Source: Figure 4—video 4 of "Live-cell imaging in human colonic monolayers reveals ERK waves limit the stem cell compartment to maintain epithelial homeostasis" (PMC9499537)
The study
The authors grow human colon organoids as flat 2D monolayers (GiLA1 line, derived from a polyp). The monolayers contain clusters of densely packed cells, called nodes, surrounded by less dense non-node cells. They film ERK kinase activity in single cells and test how changing it affects tissue patterning.

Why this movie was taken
To follow a monolayer after a brief exposure to PMA (phorbol 12-myristate 13-acetate), a drug used to activate the ERK pathway, which also activates protein kinase C. Cells received 100 nM PMA for 1 min before imaging, then washout. Two panels, same field: left, H2B-iRFP670 (purple), marking nuclei; right, ERK-KTR-mRuby2 (white), an ERK activity reporter. Reporter mostly in the nucleus means low ERK activity; mostly in the cytoplasm means high. The printed clock runs from 0 to 47.75 h; the caption says one image every 30 min, but the clock and frame count suggest about 15 min. Scale bar 100 µm.

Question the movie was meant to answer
After a short PMA pulse, what happens over two days to ERK activity and to the arrangement of cells in the monolayer?

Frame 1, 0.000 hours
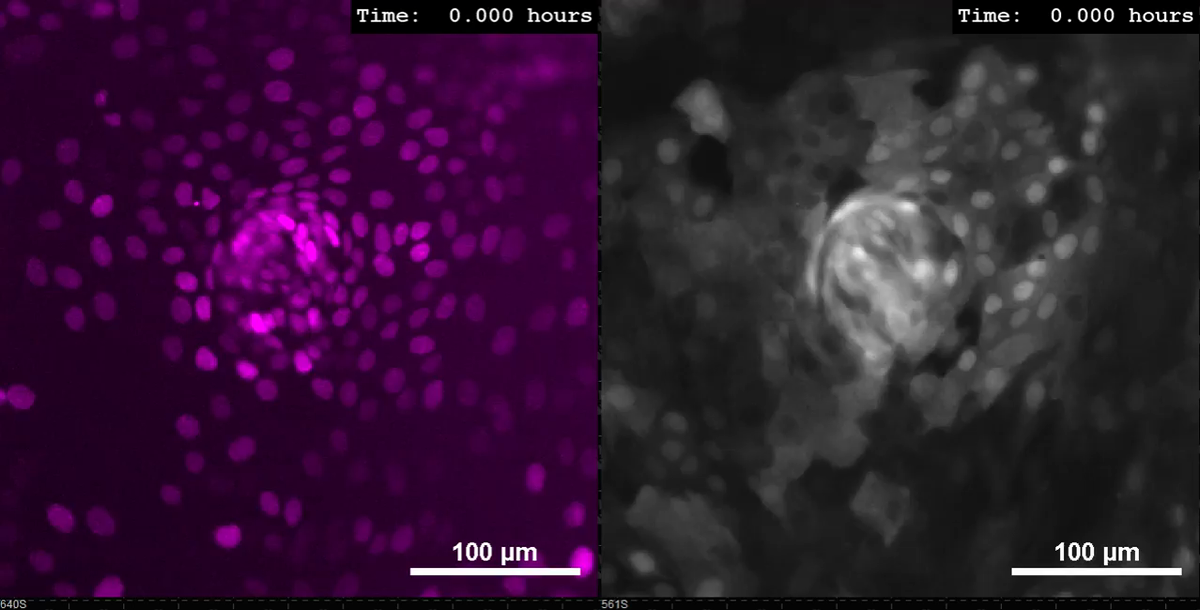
The colon epithelium here has organised itself into a node, a tightly packed mound of small cells about 90 µm across, set in a sheet of flatter, widely spaced non-node cells. H2B-marked nuclei crowd and overlap in the node. Those at its rim are elongated and lie along its edge, as if the cells wrap around it, while nuclei further out are rounder and far apart. In related colon cultures, nodes hold stem-like, proliferative cells and the surroundings more differentiated ones, but these markers do not show cell identity.

ERK, at the end of the EGFR–Ras–MEK cascade, drives proliferation and motility. When active, it phosphorylates the KTR, which then leaves the nucleus within minutes. PMA mimics diacylglycerol and activates protein kinase C, which feeds into Ras–Raf, but PKC also acts on junctions and actin, so later changes in tissue shape need not come from ERK alone.

ERK activity is patchy now. Many non-node cells on one flank have nuclei brighter than their cytoplasm (low ERK), whereas some patches above and below the node show nuclei as dark as or darker than the cytoplasm, suggesting higher activity. Reporter expression varies between cells, and stacked cells blur the node's readout. With PMA just given, this is probably close to the resting pattern, and the node is intact.

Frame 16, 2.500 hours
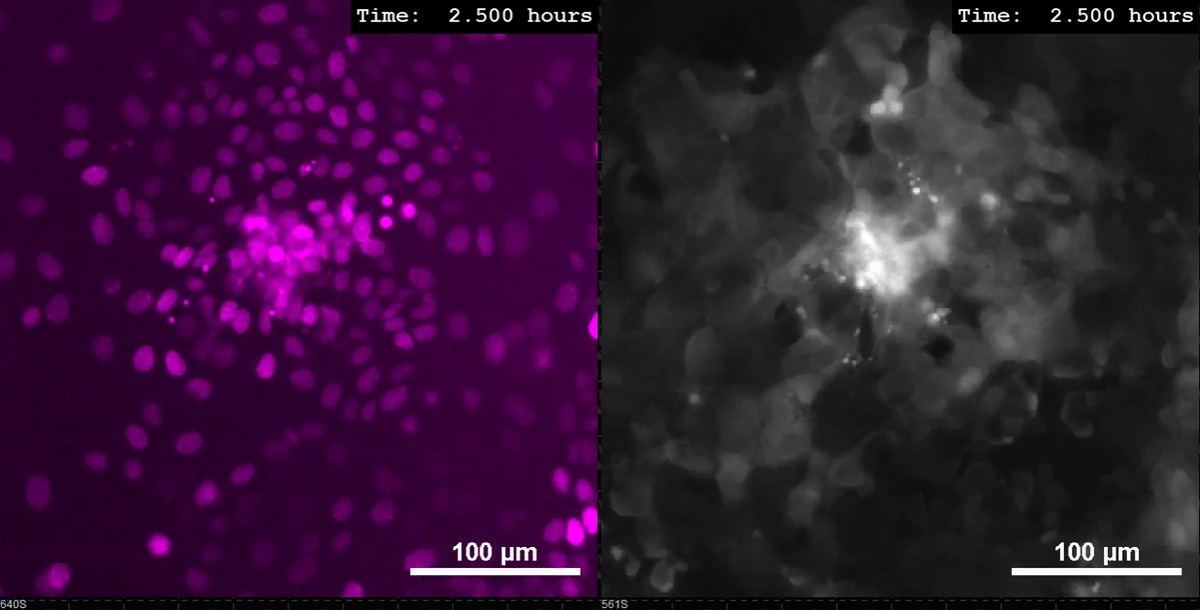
The PMA pulse switches ERK on across the sheet within the first 15 minutes: flank cells that began with bright nuclei export the KTR and their nuclei turn dark. This fits fast PKC-to-Ras–Raf signalling and supports the first frame as near rest. The activation then comes in two steps. The share of readable cells with nuclei darker than cytoplasm falls from about 60% at 0.25 h to about a quarter by 1 h, then climbs back to about half at 2.25–2.5 h. PMA lingering in membranes could sustain signalling, and the second rise could come from EGFR ligands released by damaged neighbours.

The node responds more slowly. It is still round at 0.25 h, loses its smooth rim and wrapped edge cells by 0.75–1.25 h, and draws into a smaller, irregular clump of rounded, piled-up cells by about 2–2.5 h. ERK activation thus precedes the collapse, though PKC acting on junctions and actomyosin could also drive it. From about 1.25 h whole nuclei around the clump break into several H2B-bright fragments, with KTR-bright bodies beside them, so some cells are very probably dying. Stacking makes ERK unreadable in the clump, so its brightness there is not activity.

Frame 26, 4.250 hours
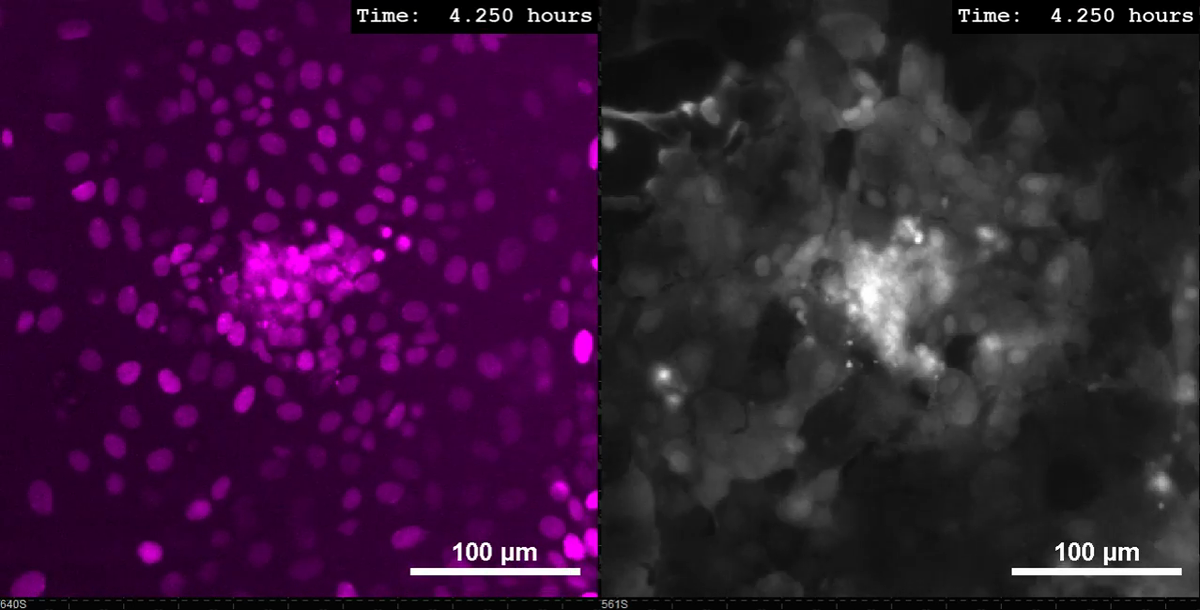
ERK activity is now falling across much of the sheet. From about 3.25 h, and most clearly by 4.25 h, non-node cells beside the clump show nuclei standing out as pale ovals against dimmer cytoplasm, so the KTR is returning to the nucleus. The partial recovery noted earlier has become widespread, though uneven. This probably reflects fading PKC input plus ERK-induced feedback, such as DUSP phosphatases.

The node does not re-form as ERK falls. Its clump loosens and broadens: individual nuclei become easier to separate, and from about 3.75 h a lobe of rounded cells extends from its lower edge. Cells are probably spreading out of the pile, with motility and junction changes outlasting the ERK pulse, but shed cells lying on top could look similar.

Far from the node, at the upper-left margin, cells shrink into bright, thin strands beside a dark area from about 3.25 h, suggesting retraction and a gap opening, perhaps from actomyosin tension or weakened adhesion.

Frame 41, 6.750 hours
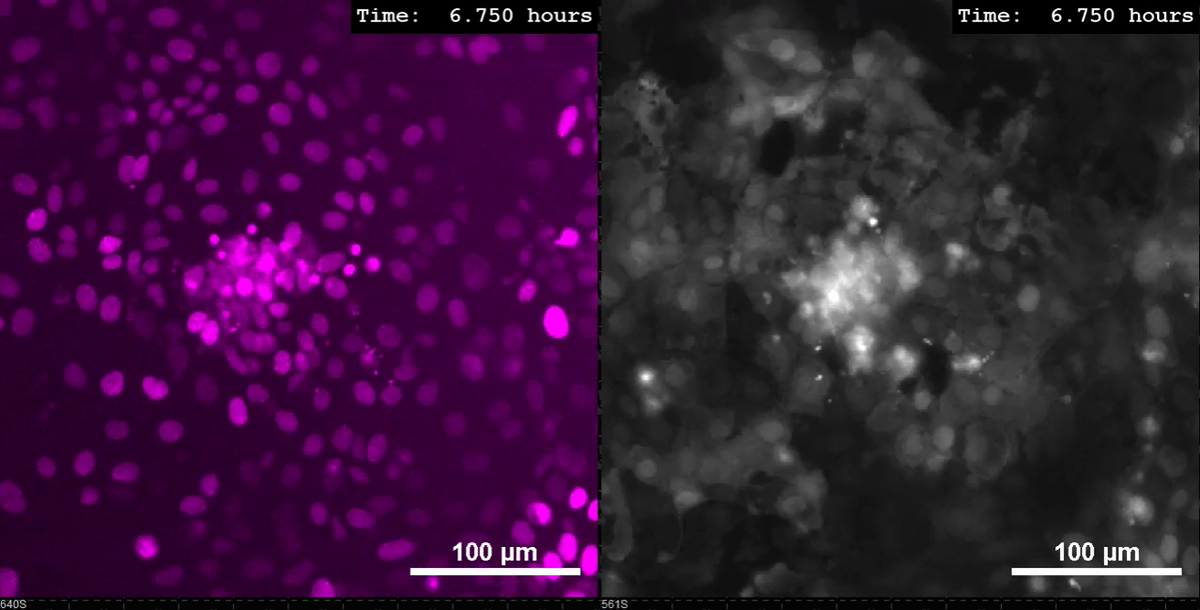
The sheet closes the gap at its upper-left margin, so the retraction noted earlier was transient. From about 4.75 h the bright, thin strands thicken into a cell edge that advances outward, and by 6.25 h dim, flat cells occupy most of the formerly dark area. The epithelium shifts toward that flank in a gradient: cells next to the margin move by about 37 µm, the node by about 18 µm, and lower cells by about 10–15 µm, with some of them barely moving. This argues against simple stage drift. Neighbours are probably spreading and crawling into free space together.

ERK stays low in many readable non-node cells, whose nuclei remain paler than their cytoplasm. Movement therefore continues without obvious sheet-wide ERK reactivation, though brief or local pulses could be missed.

The node keeps dispersing: the lobe below it splits into separate rounded clusters, and nuclei along its lower side are more spaced. A persistent core shows dispersal is incomplete. Small H2B-bright specks below and beside it probably mark dying cells, so loss may contribute alongside spreading.

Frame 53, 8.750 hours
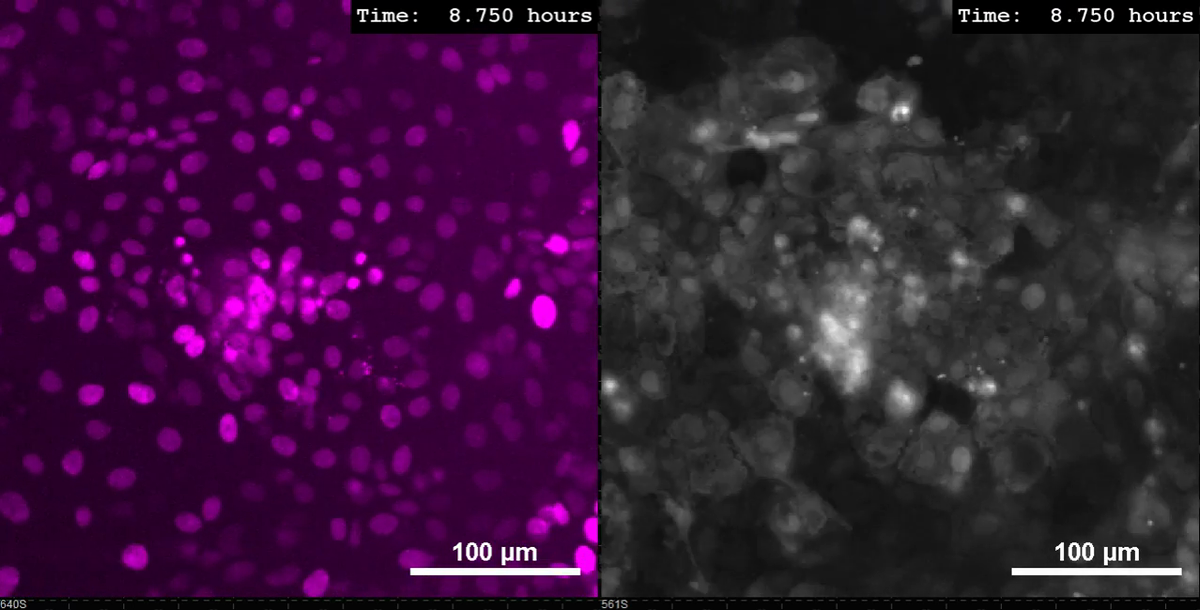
The node keeps giving up its cells, but unevenly. Its upper and left parts thin out from about 7.75 h, leaving a narrow core and separate pale nuclei where cells had been piled up. The core meanwhile draws toward the rounded cluster below it, and the two merge by 8.75 h, so the splitting noted earlier was partly reversible. Renewed cell–cell adhesion could explain the merger, as could loose cells sliding over the sheet. Compact, H2B-bright bodies left beside the core probably are dying or shed cells.

ERK shows no new sheet-wide pulse. Many nuclei around the core stay paler than their cytoplasm, while a few flat cells below it have dark nuclei, suggesting patchy activity.

The sheet is still rearranging: two small KTR-dark gaps persist, and stretched cells with elongated nuclei line one of them above the node, probably under tension. At the upper margin, further along from the gap that closed, KTR-bright cells retract around 7 h and only partly spread back. H2B-marked nuclei already occupy the dark area beyond them, so low-reporter cells lie there rather than bare substrate.

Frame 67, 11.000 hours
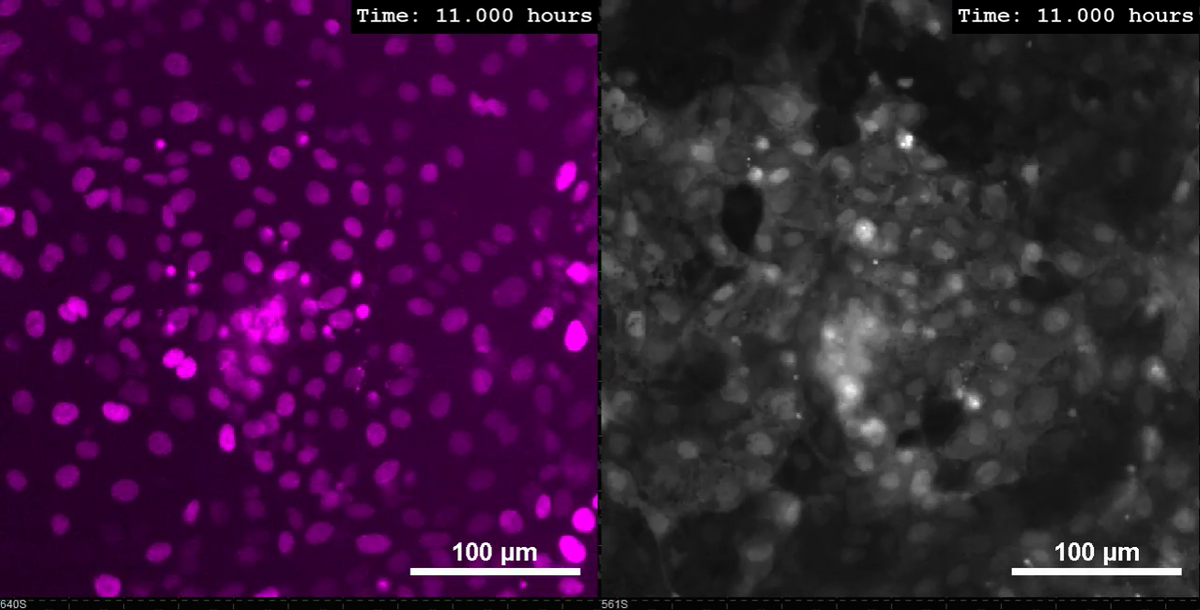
ERK activity settles to low across more of the sheet. By 11 h most readable cells right of and below the core, including the area where dark nuclei stood out at 8.75 h, have nuclei paler than their cytoplasm. The KTR has probably returned as feedback and loss of PKC input quench the pathway.

The tissue nevertheless keeps deforming. Most nuclei move downward by about 8–14 µm. Those left of the node also move left, typically by about 5 and at most about 15 µm, while many on the upper right move right by about 11 µm, so the sheet is stretching as well as shifting. The strand of stretched cells above the upper-left gap shortens and breaks into rounded bodies by about 10.25 h, while the gap elongates to about 40 µm. Failed attachments under tension could explain this. KTR-bright cells at the upper margin also draw back again from their low-reporter neighbours.

The core persists without rebuilding a smooth rim. Its lower side trails into a curved chain of cells whose nuclei are easier to separate, consistent with slow spreading. Low ERK alone has not restored the node so far.

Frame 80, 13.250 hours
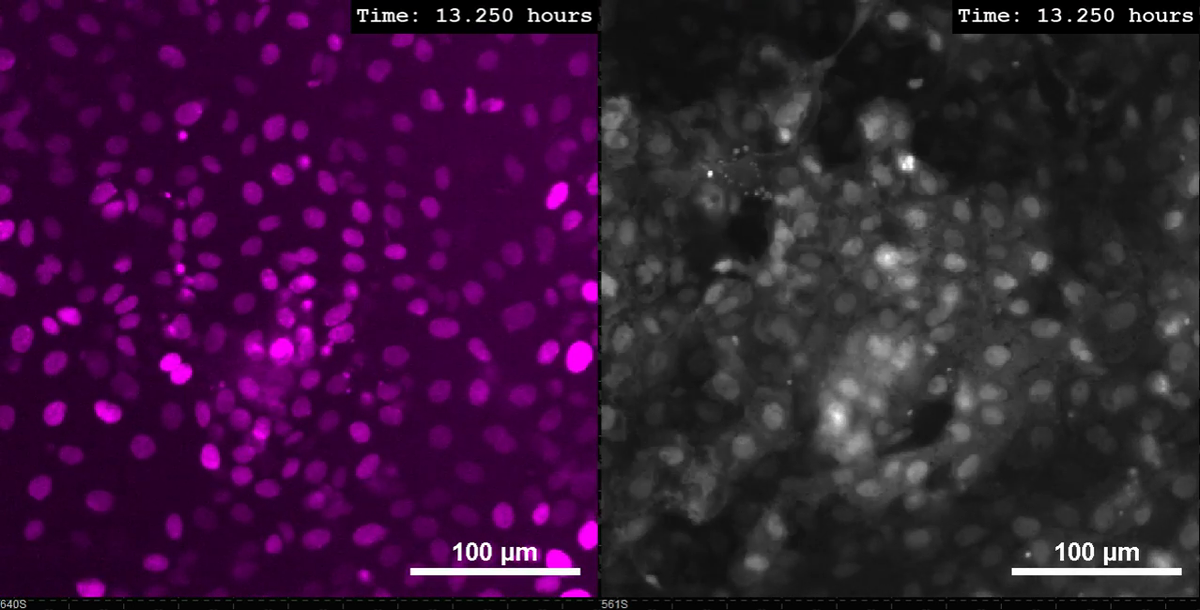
ERK activity stays low across the sheet while the former node keeps loosening. Around the core, and in the region above and right of it, most readable nuclei now stand out paler than their cytoplasm, consistent with continued KTR return; sharper focus may add to this contrast.

Nuclei that overlapped at 11 h become easier to separate by 11.75–12.5 h, leaving a few H2B-bright nuclei over a diffuse haze from stacked cells. The core's brightest nucleus shifts down and right by about 17 µm, while the bright nuclear pair on its left barely moves. Cells are therefore rearranging relative to one another, probably by spreading and sliding out of the pile.

Above the upper-left gap, an H2B-bright body breaks into several specks by 11.75 h as KTR-bright specks appear nearby, suggesting apoptotic fragmentation. The gap below the core narrows to a slit, probably as neighbours spread, and the upper-left gap shrinks late. At the upper margin KTR-bright cells still draw back, with a thin cell process stretched outward from about 12.5 h, next to low-reporter cells whose nuclei fill the dark area.

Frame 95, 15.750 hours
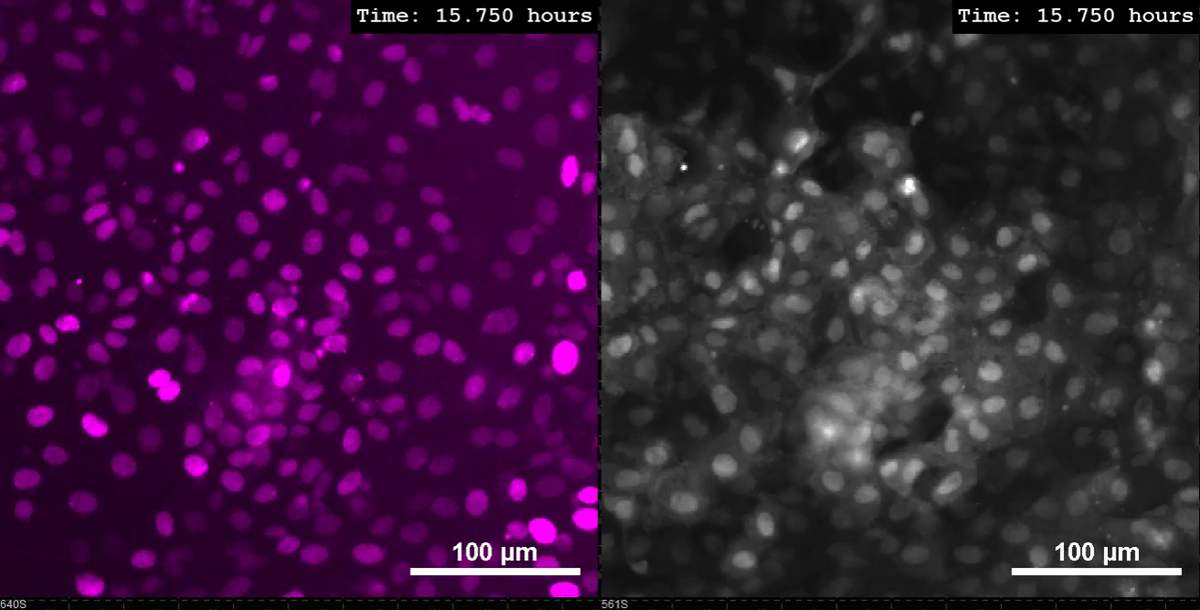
The monolayer settles further into low ERK while its cells keep flowing past one another. By 15.75 h the KTR is concentrated in nuclei across most of the readable sheet, especially above and right of the former node. A bright cluster above the core resolves into separate nuclei, probably as piled cells flatten into the layer.

The core persists as a blurred stack, now about 15 µm lower. Lower-right cells instead move left and slightly upward, by up to roughly 15 µm, reversing the earlier rightward stretch. These opposing movements rule out stage drift alone and suggest collective shear, perhaps driven by uneven traction or tension. The approaching cells do not yet pack into a new node.

Repair and tearing continue together: the slit below the core shrinks from about 15.25 h, while a gap right of the node becomes distinct around the same time. The upper-left gap stays open, and fewer KTR-bright specks remain around it, suggesting that debris from the presumed dying cell has been cleared or washed away.

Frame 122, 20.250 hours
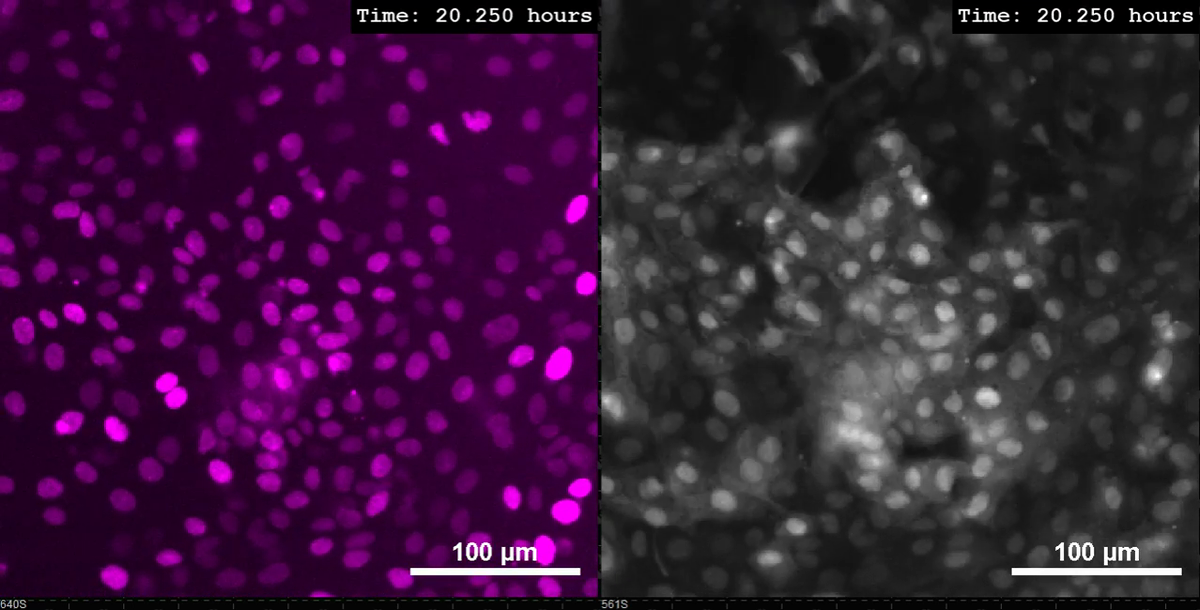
The monolayer stays mostly in low ERK, but a brief ERK wave crosses its upper-left part. From 19.25 h cells near the left edge lose nuclear KTR contrast while their H2B stays sharp, and cells about 40–70 µm further in follow by 19.75 h. The first cells recover by 20.25 h, so each is active for under an hour. Relay through EGFR ligands is a likely cause, as in other epithelia (PMC8548211), and nothing here shows a renewed PMA effect. Elsewhere the KTR remains nuclear.

Cells also begin to converge. Those lower-left of the core move rightward by about 13–17 µm, and some right-hand cells drift down. The core stays a diffuse stack without a smooth rim, so this may be early re-compaction or just continued flow.

At the upper margin, tension probably outruns adhesion. Stretched cells there pull taut by 18 h, then one cell or small clump lifts out of focus by 18.75–19.25 h and is compact and sharper by 20.25 h, close to the region the wave crosses. Cells meanwhile cover much of the upper-left gap, and the gap right of the node narrows. The slit below the core remains open, so its earlier shrinkage was not closure.

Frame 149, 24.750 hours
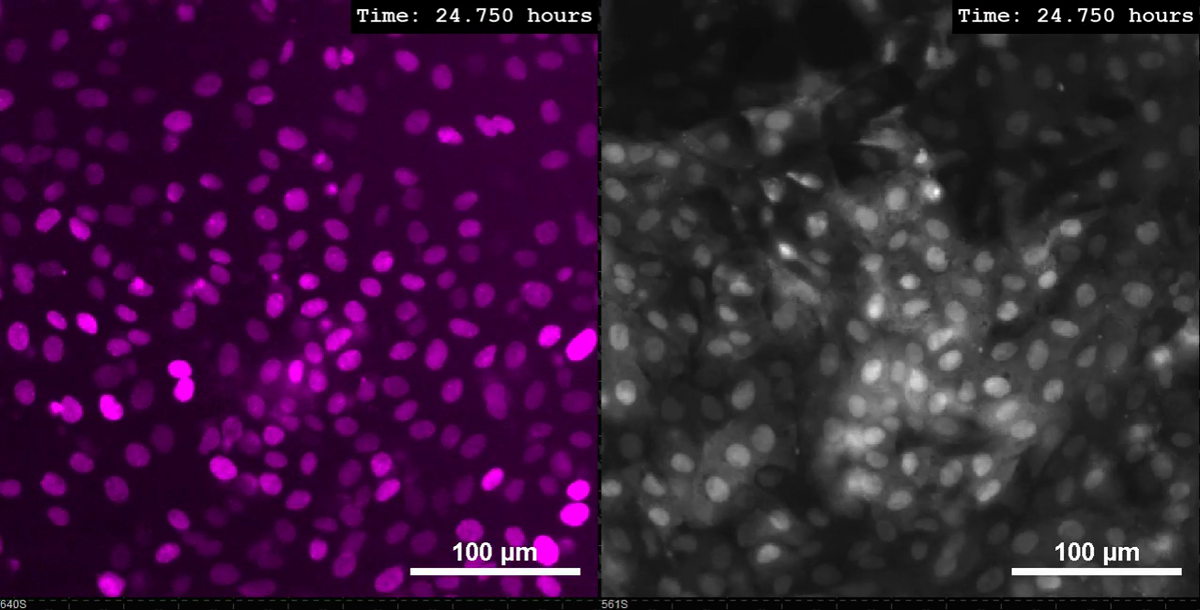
The monolayer stays mostly in low ERK and keeps flattening instead of rebuilding a node. The KTR is still nuclear in most readable cells. The exception is a small group lower-left of the core, whose nuclei nearly blend into a brighter cytoplasm at 23.25 h, then stand out again by 24 h. Nearby nuclei keep their contrast, so defocus is a poor explanation. This is probably a brief local ERK pulse, weaker and smaller than the upper-left wave at 19.25–20 h.

Core nuclei that sat in a haze at 20.25 h are now easier to separate, which weakens my suggestion of early re-compaction. The slit below the core fades between 23.25 and 24.75 h as cells cover it, probably by spreading.

KTR-bright cells also advance at the upper margin and narrow the dark notch there. Upper-left of the core, however, cells become thin, KTR-bright slivers from about 23.25 h beside widening dark spaces, suggesting stretching or detachment under tension.

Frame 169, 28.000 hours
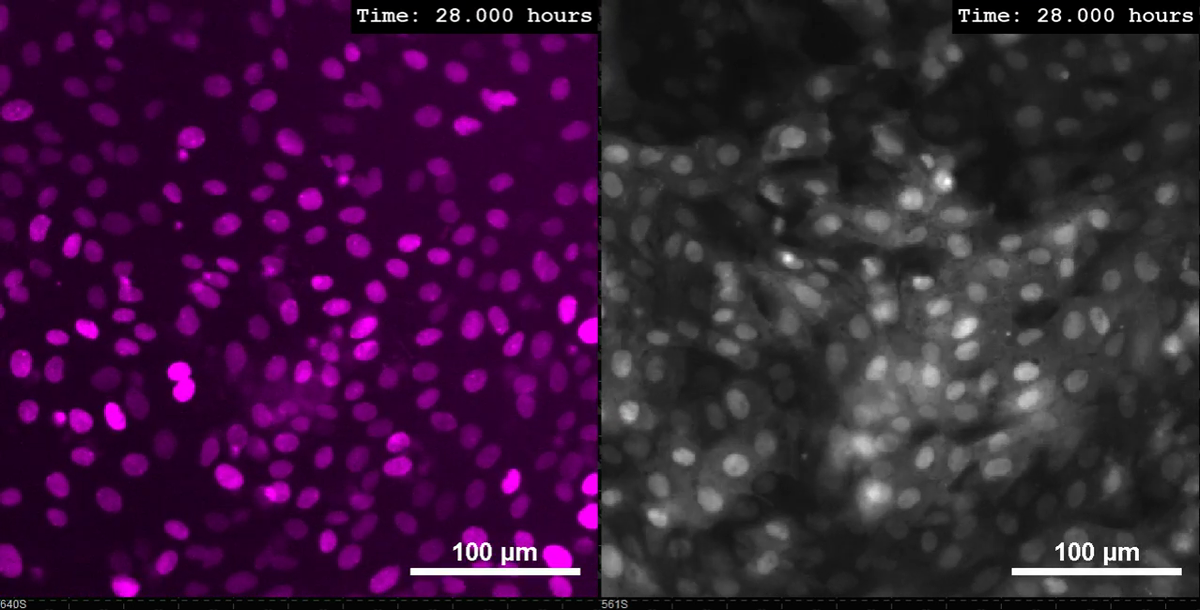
The monolayer stays in low ERK, with the KTR still nuclear in most readable cells, yet it keeps tearing and resealing. The slit below the core reopens by 25.25 h and widens through about 26.75 h before becoming indistinct by 28 h, so the cover I described at 24.75 h was temporary.

Upper-left of the core, the thin KTR-bright cells stretch further until about 26.75 h. Most then shorten or flatten, but an elongated gap has opened between them and the core, with compact bright cells on its lower side. Attachments probably yielded under tension there and the freed cells recoiled, though local death or detachment is possible.

Right-hand nuclei drift outward by about 14 µm, and up to about 19 µm, while the bright pair left of the core stays nearly fixed, so the sheet is stretching rather than converging. The core's haze grows more diffuse as a KTR-bright, compact clump sharpens at its lower edge from 27.5 h. This could be rounded or extruding cells; a node has not re-formed.

